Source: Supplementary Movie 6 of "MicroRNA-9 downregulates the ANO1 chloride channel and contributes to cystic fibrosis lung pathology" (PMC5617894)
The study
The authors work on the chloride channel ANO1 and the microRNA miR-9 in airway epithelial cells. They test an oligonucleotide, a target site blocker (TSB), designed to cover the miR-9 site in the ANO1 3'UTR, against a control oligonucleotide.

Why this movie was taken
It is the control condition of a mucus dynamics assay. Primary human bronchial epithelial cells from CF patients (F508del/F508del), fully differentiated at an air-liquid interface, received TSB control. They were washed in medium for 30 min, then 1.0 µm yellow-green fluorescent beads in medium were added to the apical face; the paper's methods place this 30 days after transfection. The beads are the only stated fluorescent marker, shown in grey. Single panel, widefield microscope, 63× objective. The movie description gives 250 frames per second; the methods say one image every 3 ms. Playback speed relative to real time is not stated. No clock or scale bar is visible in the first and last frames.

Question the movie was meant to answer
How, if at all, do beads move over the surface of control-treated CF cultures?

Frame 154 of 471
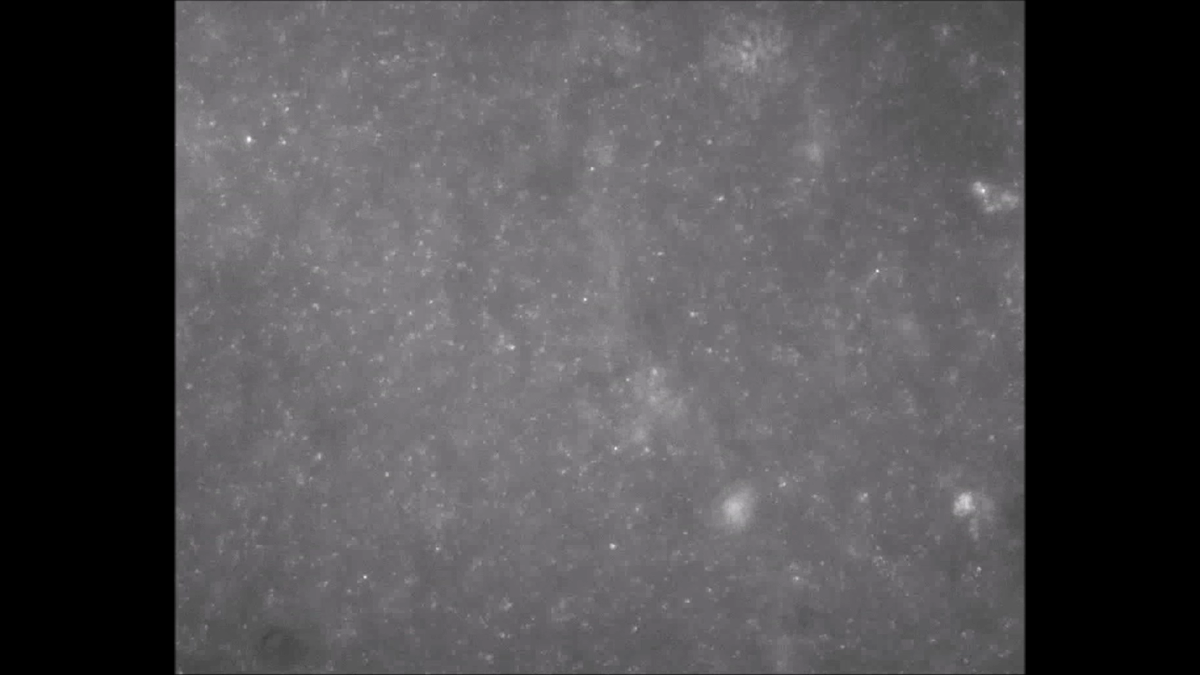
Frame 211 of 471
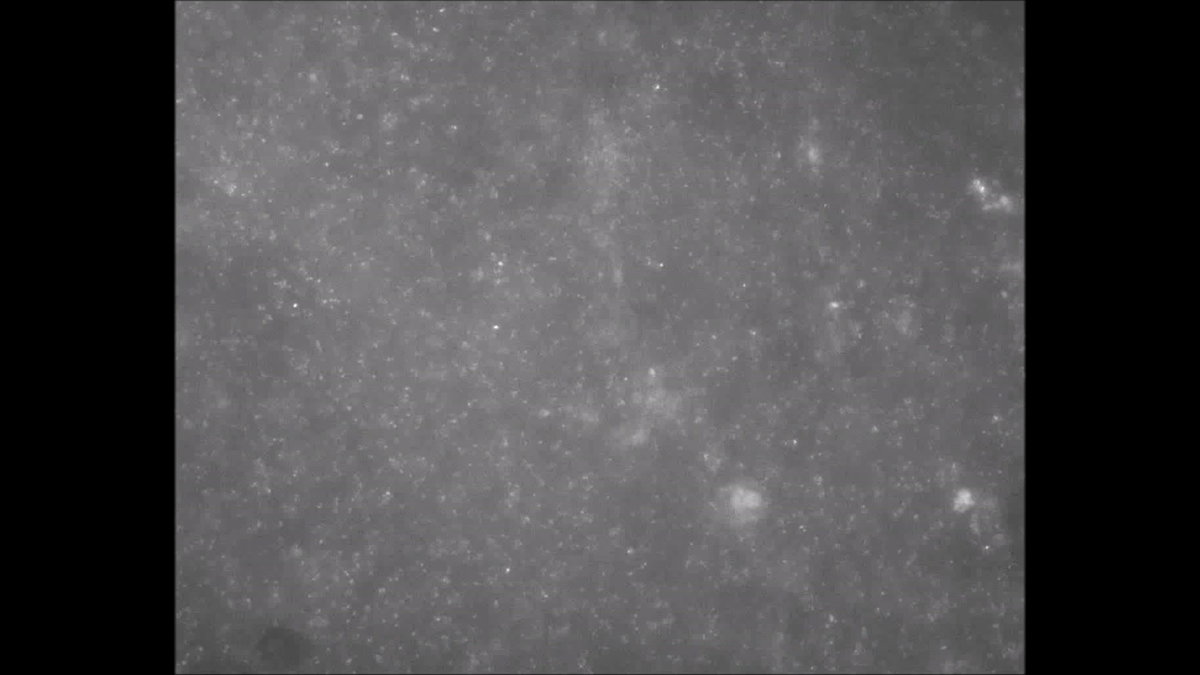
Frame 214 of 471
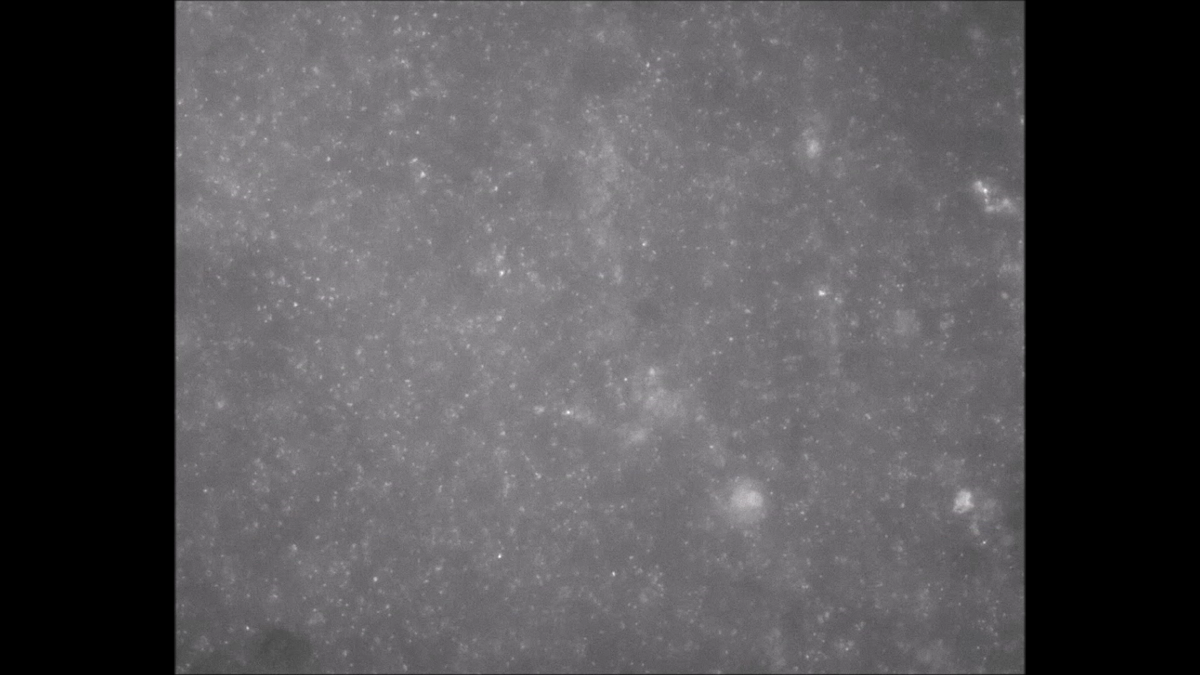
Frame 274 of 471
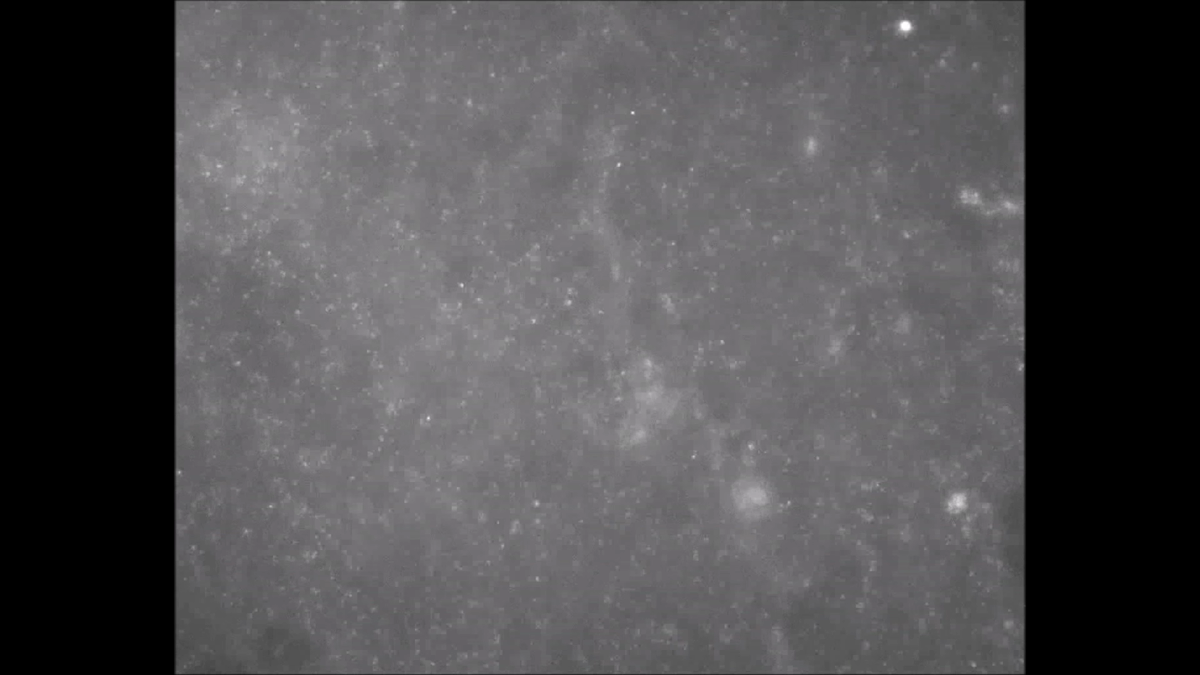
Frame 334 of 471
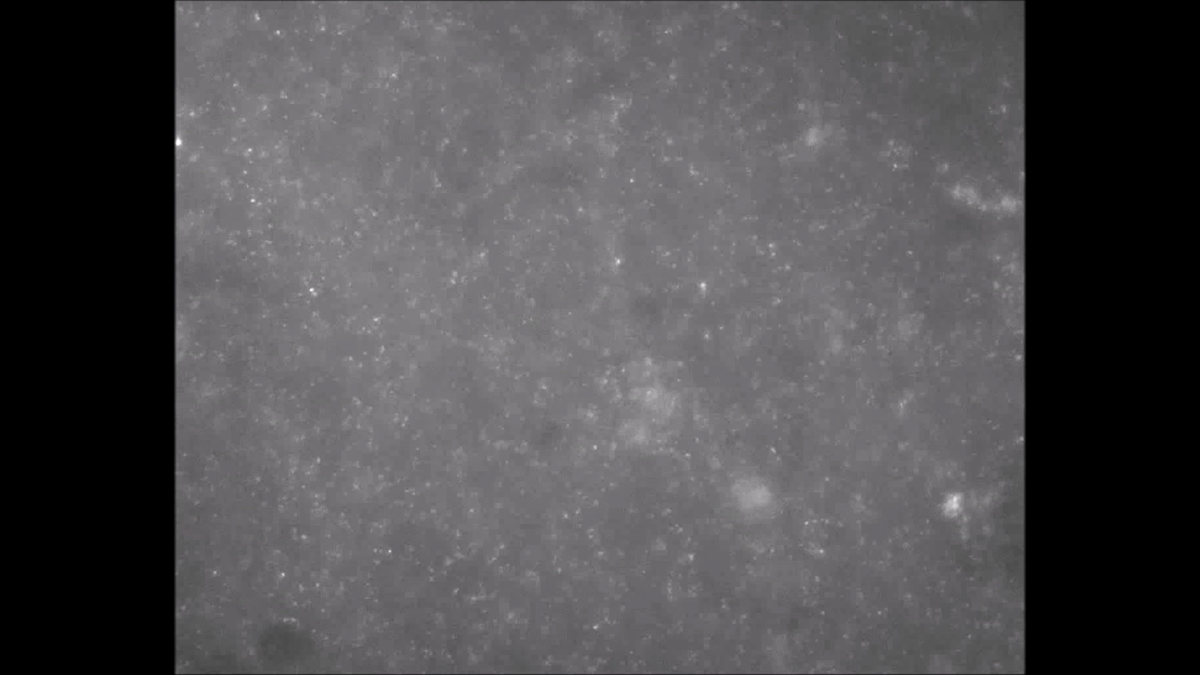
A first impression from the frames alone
Two supposedly anchored bodies creep toward each other, across the stream. Seen: the halted clump and its bright neighbour keep their places until about frame 154-188. After that the clump creeps toward the strand's side and the neighbour creeps inward, each by roughly 3% of the field's width. By eye on the contact sheets, the gap between them narrows by about a fifth. The knot also shifts slightly inward and the strand's inner end creeps inward from about the same time, while the central haze stays put, so this is not stage drift. The motion is mostly perpendicular to the bead stream, so simple drag along the stream does not explain it. Inference: the bodies may be linked by unlabelled elastic mucus that is tightening or being pushed sideways by passing fluid. A converging near-cell current or tissue movement under them could do the same. The notes call these objects held, with only slow creep, and do not say that the creep is opposed.

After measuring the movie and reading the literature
Two stuck clumps drift closer, cause unknown
In one movie of a cystic fibrosis airway culture, two stuck clumps on either side of a bead stream end up about a fifth closer together by creeping across the current, but they make their main moves at different times and nothing in the movie shows whether they are connected.

No test available in this movie can decide the cause: the mucus is unlabelled and nothing is cut. A lagged timing test also came out partly against my reading.

Seen, in one pair in one movie: a bright clump that arrived about frame 45 and a neighbour to its right close from 231 px to 181 px between frames 154 and 465, 22%. The clump goes about 30 px right and the neighbour 20 px left, and template matching agrees. Three other spots end within about 2 px, so this is not stage drift.

The first reader was right that the motion is mostly across the stream. Clump and neighbour creep 60 and 72 degrees from the mean local bead flow, whereas 9 of 9 other landmarks that creep at least 5 px stay within 45 degrees of it (four lie on one streak). This pair also closes most of 91 landmark pairs, although 45 of the 91 close to some degree, and it was picked because it closes.

The common onset is not supported. The clump was still sliding up the picture until about frame 154. Its main move is a step at frames 182-206, while it turns and becomes two-lobed. The neighbour moves only 1 px across that step, less than its usual 3 px, and makes its own largest step near frame 256. Same-time velocities are weakly related (p 0.09 or more). If a delay is allowed, the neighbour follows by 19-20 distinct frames with r 0.45-0.80 and p 0.01-0.02. That rests on one step in each body and a lag chosen afterwards, so I count it as weak evidence for a delayed link. A hinge fit also gives different onsets from the step test.

My best guess, about 60%, is that each body slips on its own attachments under ciliary flow. The neighbour's left flank is brushed by a lane running up and left, but beads north of it run slightly right, and the clump's rightward creep has no matching bead current. A slack link (15%) or a shove from the right on the neighbour (12%) remain open; the strand tip steps inward near the same time.

In Movie 7, 4 of 36 pairs close, by 2 px at most. That is one movie per condition, so no treatment claim follows.

The source paper plots only bead tracks and speeds. Elastic strands that pull held material, and adhesion that turns flow sideways, are known. What is left is a single unexplained closing pair.

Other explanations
1. Mucus link between the two bodies (about 15%). For: opposed cross-stream motion, strongest closing pair of 91, delayed neighbour step (r 0.45-0.80 at 19-20 distinct frames). Against: no response at the clump's own step, weak same-time correlation, no visible strand, and beads cross the gap (I did not measure whether they are deflected). A taut link is counted against; a slack or viscous one is not excluded.

2. Shove from the right by unlabelled material (about 12%). For: neighbour and strand tip have their largest inward steps close together, frames 256 and 250; a dark patch at the right edge darkens after about frame 220. Against: the feature at (1005,235) shows no lasting leftward shift, and the patch's intensity fluctuates. It would not move the clump rightward.

3. Converging near-cell current under both bodies (about 6%). For: small inward components in some windows beside the bodies. Against: mean local flow is nearly straight up at the clump (0.8, -7.8). Flow below the bead plane is unseen.

4. Clump shift is only a defocus or shape change (about 4% as whole cause). For: fading and two lobes. Against: neighbour moves as a stable template (NCC at least 0.91) and gives about 20 of the 50 px.

5. Stage or tissue drift or scale change (under 3%). Against: three spots end within about 2 px; median pair-gap change +1.2 px.

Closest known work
Nearest: PMC9060506 (passages read): microdisks in CF pig airways recoil abruptly, attributed to elastic mucus strands that TCEP breaks. Same: held material in CF airways moving other than forward. Differs: backward, centimetre-scale recoil in vivo. Left as new: one pair of held bodies closing across the stream on a human CF culture, without a demonstrated link.

PMC10661087 (passages read): model in which temporary goblet-cell adhesion slows bundles and turns them across the flow. Same: attachment turns drag sideways. Differs: long strands, simulation.

PMC13345036 (passages read): large particles on pig trachea stay static until captured by strands. Differs: no closing pairs.

PMC8620232 (passages read): mucus threads collect beads and gather into assemblies. Same: threads gather. Differs: moving threads on pig trachea.

PMC5799192 (passages read): local flows and swirls of 1 µm beads on washed human bronchial cultures. Differs: held debris pairs not described in the passages read.

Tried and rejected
Rejected: stage drift and scale change; repeated frames (removed); threshold-dependent centroid; drag along the mean stream as the full cause for either body. My own earlier claim that the pair is not unusual was withdrawn: it is the most closing of 91, and both bodies are off the flow direction. Correction: pair-gap changes in a check are printed as percent but are px. Not rejected: a delayed link. The match method finds the clump's sudden step, so it can detect such moves, but weak landmarks had match scores near 0.7.

